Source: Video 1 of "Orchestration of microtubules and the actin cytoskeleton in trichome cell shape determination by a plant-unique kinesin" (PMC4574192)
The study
The authors use live-cell imaging, mutants and purified protein fragments to ask what KCBP (kinesin-like calmodulin-binding protein), a kinesin found only in plants, does in cells, with most of the work on leaf hairs (trichomes).

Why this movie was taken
It is part of the basic description of KCBP in ordinary leaf surface cells. It shows living Arabidopsis thaliana epidermal pavement cells from a line made by crossing plants carrying GFP-tagged KCBP, expressed from its own regulatory elements, with a microtubule marker line. GFP-KCBP is green; mCherry-TUB6, a tagged tubulin that labels microtubules (MTs), is red. No treatment is mentioned. Three panels show the same field: KCBP alone (left), MTs alone (middle) and the merge (right), where overlap of the two colours looks yellow. Imaging was by spinning-disc confocal microscopy, with 30 frames 3 s apart, about 1.5 min in all; no clock is printed. Scale bar 5 µm.

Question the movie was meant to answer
Where is KCBP in relation to the cortical microtubules of these cells, and how does its signal behave over time?

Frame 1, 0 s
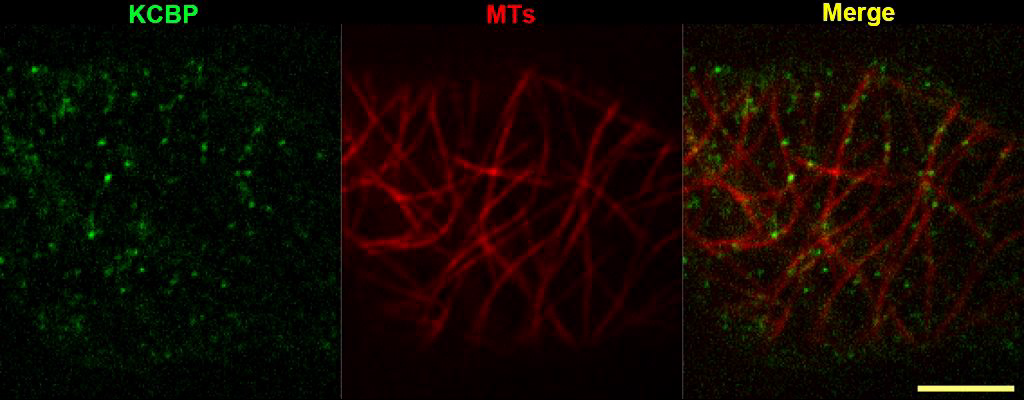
Beneath the plasma membrane of this pavement cell lies a cortical microtubule array, which in plant cells generally guides cellulose deposition and so helps set cell shape. Its microtubules are anchored along the membrane while their ends grow and shrink. Here mCherry-TUB6 shows them running at many angles, crossing one another and in places merging into thicker, brighter tracks that are probably bundles.

KCBP is a kinesin-14. From other work, its motor walks toward microtubule minus ends and is inhibited by Ca²⁺-calmodulin; it also has a second microtubule-binding region and a MyTH4-FERM tail, the kind of module that in myosins can bind cargo, membrane or other cytoskeletal proteins.

At this moment GFP-KCBP does not coat the lattice evenly. It is gathered in small puncta of differing brightness, probably several motors each in the brighter ones, over a weak, noisy background. Many puncta sit on or beside microtubules, including two bright ones along a curved track, while others lie in gaps with no visible polymer. Those could be KCBP held at the membrane or in the cytoplasm, or on microtubules too faint to see. In so dense an array some overlap is expected by chance, so the next frames must show whether puncta stay, travel along tracks, or come and go.

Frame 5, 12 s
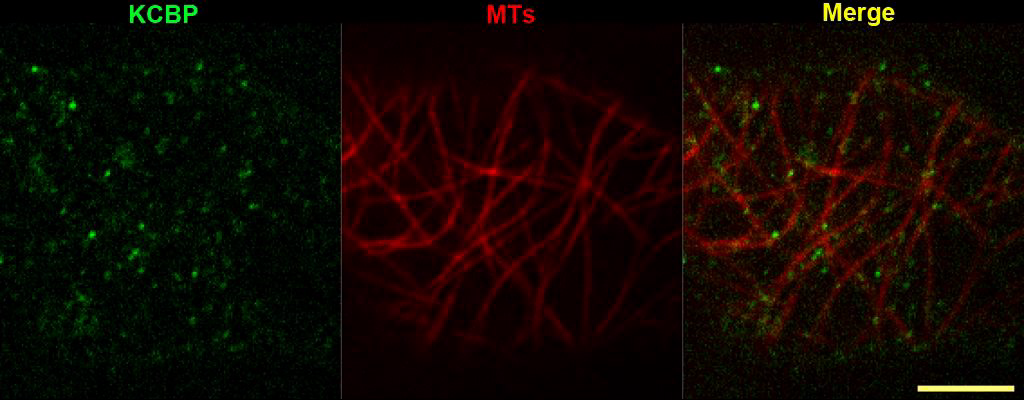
KCBP behaves here as at least two populations: some puncta hold position while others assemble or disperse within seconds. The lower of the two bright puncta on the curved track stays put and bright for the full 12 s. Its upper partner also stays but dims, and a neighbour just above it fades out. A freely diffusing particle would not hold still this long, so the lasting puncta are probably tethered to microtubules or the cell cortex.

KCBP also decorates a microtubule directly. At 6 s puncta joined by weak continuous signal trace about 3 µm of a track running down from the central crossings and follow its bend; by 12 s only separate puncta remain there. Several motors have probably bound along one polymer or bundle and then let go.

Near the upper edge of the cell, streaky KCBP gives way to one bright punctum with a short, faint tail. Minus-end-directed walking could gather motors like this, but local binding or a particle entering focus could look the same.

Diffuse KCBP on the left thins between 0 and 9 s, while a hazy patch about 1 µm wide develops near the fading punctum; both are probably cytoplasm or organelles slightly below focus. The main microtubule tracks barely move, so this turnover does not require the array to rearrange.

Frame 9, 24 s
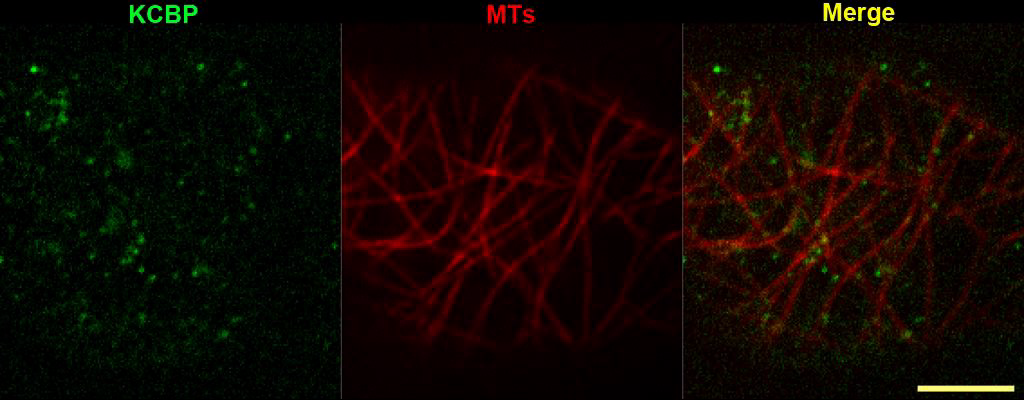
KCBP puncta vary widely in how long they stay: some last seconds, others hold one place for the whole 24 s. The lower punctum on the curved track stays bright until 18 s, then fades within 6 s without moving off along the track; its upper partner fades more gradually. Below the central microtubule crossings, one punctum appears by 18 s, peaks at 21 s and weakens by 24 s, while two others close by, in small gaps beside the tracks, have not moved since 0 s. Those two are probably anchored to something other than a visible microtubule. Bleaching alone cannot explain the changes, since some puncta brighten as others fade and one near the cell's upper edge stays bright throughout. Local binding and release of motors is likelier, although small movements in depth could contribute.

Near those crossings, several puncta now form a short row overlapping a microtubule track, which suggests multiple binding sites along one polymer or bundle.

The bright punctum that had gathered near the upper edge is largely gone by 18 s. Smaller puncta about 0.5 µm away take its place and by 24 s outline an open ring, so that accumulation gives little support for directed walking. The main microtubule tracks persist, so much of the KCBP turns over faster than its scaffold.

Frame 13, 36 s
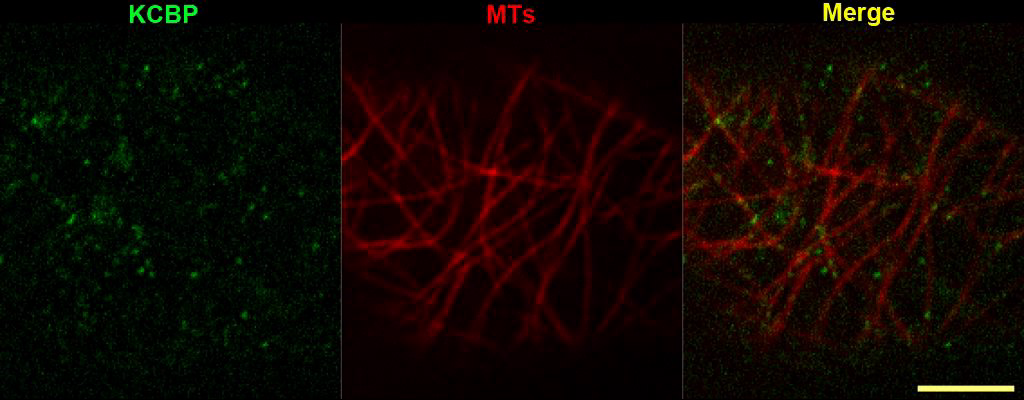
KCBP keeps redistributing over a nearly stationary microtubule array, and here a whole local assembly changes shape. The cluster near the upper edge closes into a ring about 2 µm across at 27 s, collapses to a crescent at 30 s, and spreads into a short row by 33 s. By 36 s it has fragmented, its brightest remnant overlapping a microtubule crossing. The ring suggests KCBP or cytoplasm around a passing organelle, though neither organelles nor actin are labelled.

The bright punctum just above holds its position until 30 s, dims sharply by 33 s and disappears by 36 s with no visible track, consistent with unbinding or loss from focus. The row near the central crossings lasts all 12 s while its individual puncta vary, supporting repeated binding along one polymer or bundle. Lower on the left, new KCBP patches appear at 33–36 s, the brightest beside an existing microtubule. Sustained directed walking is still not evident.

The main tracks keep their places, but a thin microtubule to the right of the long right-hand track loses its straight course over these 12 s. Thin polymers are therefore bending or turning over within a stable framework.

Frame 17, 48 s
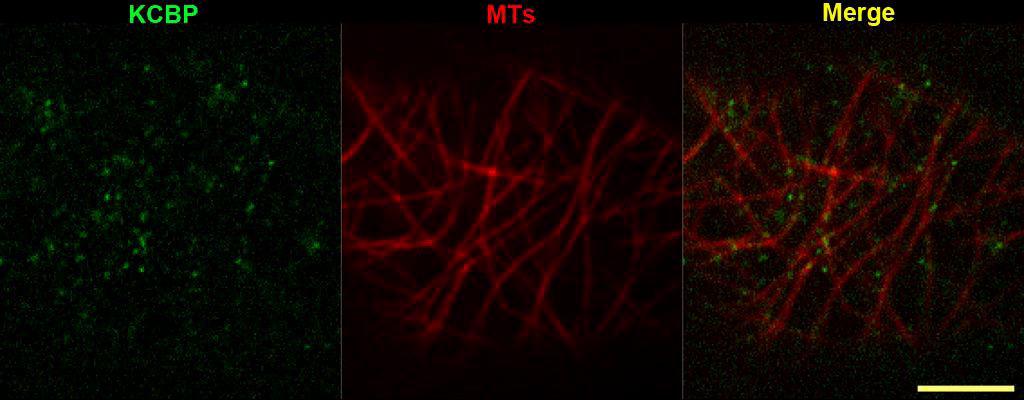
KCBP briefly lines up along one stretch of the cortical array, giving the clearest evidence so far that it binds the microtubule lattice. Between 39 and 42 s, the short row below the central crossings extends into a chain about 3 µm long that overlaps a microtubule track. By 45 s weak signal links its puncta, but at 48 s the upper part has gone and a shorter group remains. Such alignment is hard to explain by chance overlap, and suggests many motors binding one polymer or bundle and soon releasing.

The upper part appears and disappears within single 3 s steps, with no traceable advancing punctum, so direct binding fits; fast walking between frames cannot be excluded. At the chain's lower end, a bright punctum holds still from 39 to 42 s, then fades in place.

Near the upper edge, a pair of puncta becomes a hazy cluster, while a neighbouring punctum persists for all 12 s. The main microtubules hardly change, so KCBP occupancy, not track position, is what varies.

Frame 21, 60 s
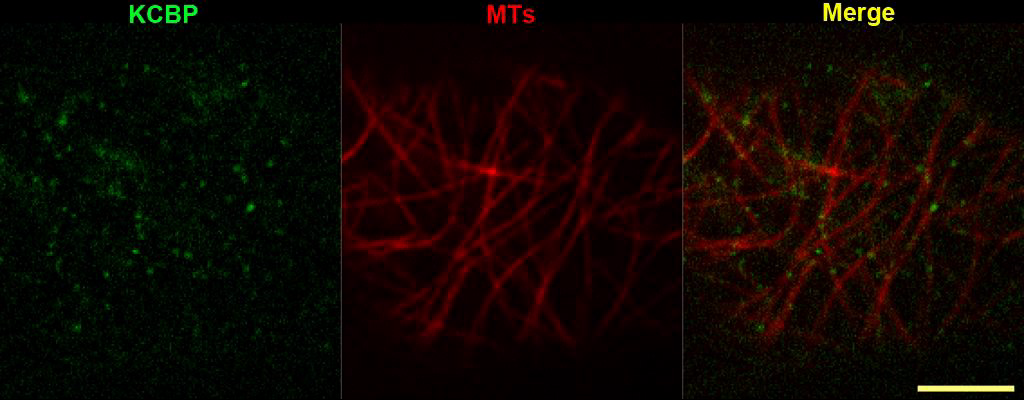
KCBP keeps binding and leaving an array that is mostly stable, and some sites are occupied again and again. Below the central crossings the chain thins. A punctum beside the track stays from 54 to 60 s in a position it has held since the movie began, while another just above it fades. A short column there at 60 s shows that this stretch still recruits KCBP. On the long track to the right, a punctum brightens at a site occupied since 0 s, and one on the upper left is bright at 54 s and fades over 6 s without moving away. These fit local binding and release better than sustained walking.

Left of the central crossings, discrete puncta give way to a diffuse KCBP haze, clearest at 57–60 s. This is probably cytoplasm or an unlabelled organelle drifting just below the cortex rather than lattice binding.

At the upper edge, a thin microtubule loses its far part between 48 and 57 s, its end retreating more than 1 µm in about 6 s while the near segment brightens. A focus change would hardly brighten one part and erase the next, so it has probably depolymerised. The rate, roughly 10 µm/min or more, suits plus-end shrinkage, measured at about 19 µm/min in other Arabidopsis epidermal cells (PMC5443160).

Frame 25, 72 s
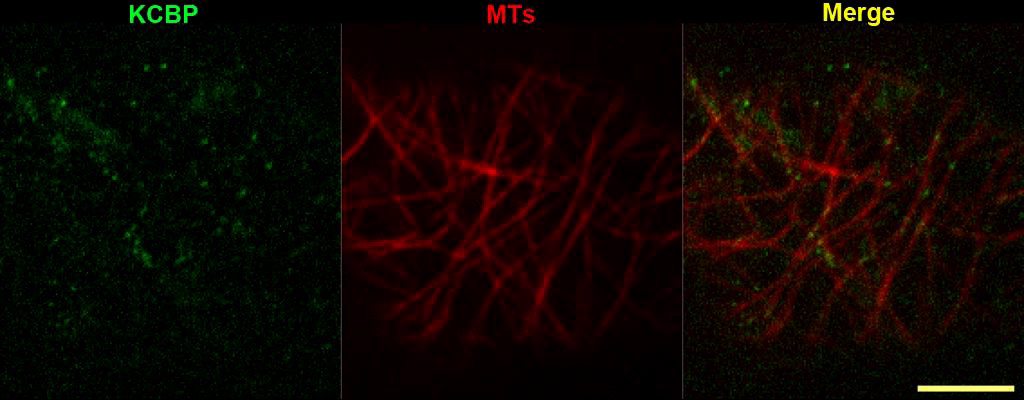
KCBP again builds a linear assembly on the stretch below the central crossings. The long-lived punctum beside the track still holds its position from 60 to 69 s and is joined at 63 s by a second one about 0.5 µm away, on a microtubule; both remain until 69 s. Just above, the column condenses into one bright punctum by 63–66 s and elongates at 69 s. By 72 s a bent chain about 2 µm long occupies this region and overlaps microtubule signal. Motors probably bound extra sites along a polymer, although existing puncta could also have shifted between frames.

Elsewhere two long stays end. The punctum on the long right-hand track fades in place from 63 s and is gone by 72 s, and one near the upper edge dims at 69 s and is lost by 72 s. Both sites had been occupied almost continuously since 0 s. Neither leaves by a visible run, so unbinding or loss from focus is likelier than walking.

The diffuse KCBP left of the crossings shifts toward the upper left and by 72 s stretches into a band several µm long. This supports moving cytoplasm or an organelle below the cortex, since the main microtubules keep their positions.

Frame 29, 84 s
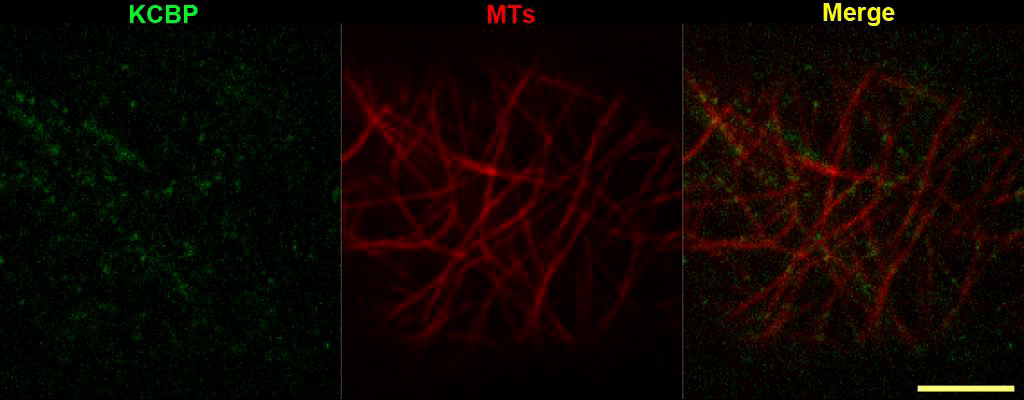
KCBP disperses from the stretch below the central crossings, and its last motors there do not visibly travel away. At 75 s the chain and several puncta above it form a file about 5 µm long. Its lower part lies on microtubules, but the file crosses more than one of them and its middle passes through a gap, so it need not mark a single polymer. At 78–81 s a diffuse KCBP streak continues beyond its lower end in nearly the same direction. The file may therefore partly follow a strand of cytoplasm or an unlabelled actin bundle. Its upper members then fade, and the bright punctum at the chain's lower end halves by 81 s and stays weak, within about 0.2 µm, at 84 s. Bleaching may contribute, but a punctum near the upper edge holds position throughout, and one right of the chain brightens in place by 81 s, so turnover continues.

The diffuse KCBP on the upper left moves back toward the central crossings after 78 s, becoming a streak about 3 µm long while the main microtubules stay put, as expected of streaming cytoplasm or an organelle.

At the upper edge, the thin microtubule lengthens again. Its end advances about 1 µm from 72 to 84 s, roughly 5 µm/min, which is an ordinary growth rate (about 7 µm/min for plus ends in other Arabidopsis epidermal cells, PMC5443160).

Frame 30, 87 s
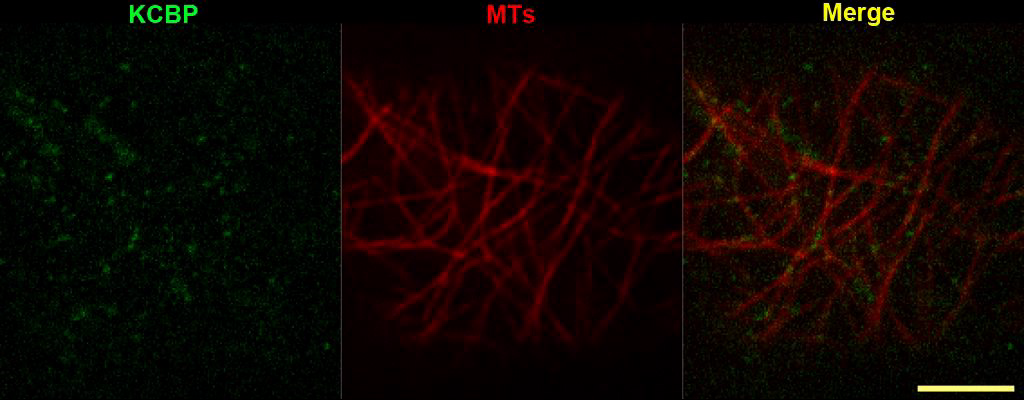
KCBP recruitment continues as the movie ends, again on microtubule stretches that have been occupied before. Below the central crossings, a weak punctum brightens in place and becomes a row about 1 µm long overlapping microtubule signal, while a fainter neighbour fades. More motors have probably bound adjacent sites, although that neighbour could have shifted to join them. A second punctum brightens in place just below the diffuse streak, as puncta right of the central crossings dim where they sit. Such opposite changes within 3 s argue against bleaching or a uniform focus shift as the whole cause.

The diffuse streak shortens and its end draws back from the crossings, again fitting moving cytoplasm or an organelle. The main microtubules keep their positions.

Over 87 s, the movie supports patchy KCBP binding to a cortical array whose main tracks persist while thin members shrink, grow or bend. Most puncta last only seconds, but a few hold one site for about a minute, on tracks and beside them. Puncta lie on tracks more often than chance predicts: about half are within 0.15 µm of a track centre, a zone covering a third of the array-bearing area. No clear sustained walking is seen, though 3 s sampling could miss short runs.

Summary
Pavement cells keep a cortical microtubule array under the plasma membrane, and KCBP, a minus-end-directed kinesin-14 by earlier work, occupies it patchily. At 0 s GFP-KCBP forms puncta, some on microtubules and others in gaps, over a weak background. At 6 s it briefly decorates about 3 µm of one track. From 0 to 24 s some puncta hold still, then fade in place while others brighten. At 27–36 s a KCBP cluster near the upper edge becomes a ring, then a crescent, and fragments. At 39–45 s KCBP lines up as a chain about 3 µm long below the central crossings. It thins from 48 s, a linear assembly re-forms by 72 s and disperses by 84 s, and a short row returns at 87 s. A few puncta hold one place for about a minute, several of them lost between 63 and 75 s. Diffuse KCBP thins on the left at 0–9 s and from about 57 s shifts there again, probably with streaming cytoplasm or an organelle. The main microtubule tracks persist, but thin ones change: one at the upper edge retreats at 48–57 s and regrows by 84–87 s. KCBP also dims overall, probably partly by bleaching.

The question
The movie answers this partly. KCBP lies on cortical microtubules as discrete puncta and short rows, best seen at 6, 42–45 and 72 s. About 52% of puncta lie within 0.15 µm of a track centre, a zone covering about 33% of the array-bearing area, so the association exceeds chance, although much single-punctum overlap is still expected by chance. Other puncta and the diffuse signal match no visible polymer. The signal is dynamic: most puncta last seconds, some last tens of seconds and a few about a minute, and the lasting ones fade in place, which fits local binding and release. Puncta on tracks do not last longer than those off them. No sustained walking can be followed. KCBP moves at about 3–8 µm/min in vitro (PMC3689661), 0.15–0.4 µm per frame, so long runs should be visible here, but short ones could be missed.

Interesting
1. KCBP returns to the stretch below the central crossings (39–48, 60–75 and 87 s). Local polymer, bundling or a cortical partner may favour binding there. Confidence is moderate, since it is one site in one cell. Faster TIRF or variable-angle imaging, with randomised-position controls and a bundle or crossover marker, would test it.

2. Diffuse KCBP moves as a band (57–87 s) while the main microtubules stay put, and KCBP also forms a ring (27 s). At 75–81 s a file of puncta crosses several tracks and a diffuse streak continues it. This could be cytoplasm displaced around organelles, or KCBP on membranes or actin. Confidence in the motion is fairly high, in its cause low. Co-imaging organelle and actin markers, free GFP and latrunculin treatment would separate these.

3. Some of the longest-lived puncta sit away from clear microtubules. One beside the tracks below the crossings stays from 0 to 72 s and one near the upper edge from 0 to about 69 s, while a brighter upper-edge punctum stays until 30 s. KCBP may be anchored at the cortex, perhaps through its MyTH4-FERM tail. Confidence in the stability is high, in the anchor low, because a faint microtubule could be missed. Oryzalin treatment and tail-deleted KCBP would test it.

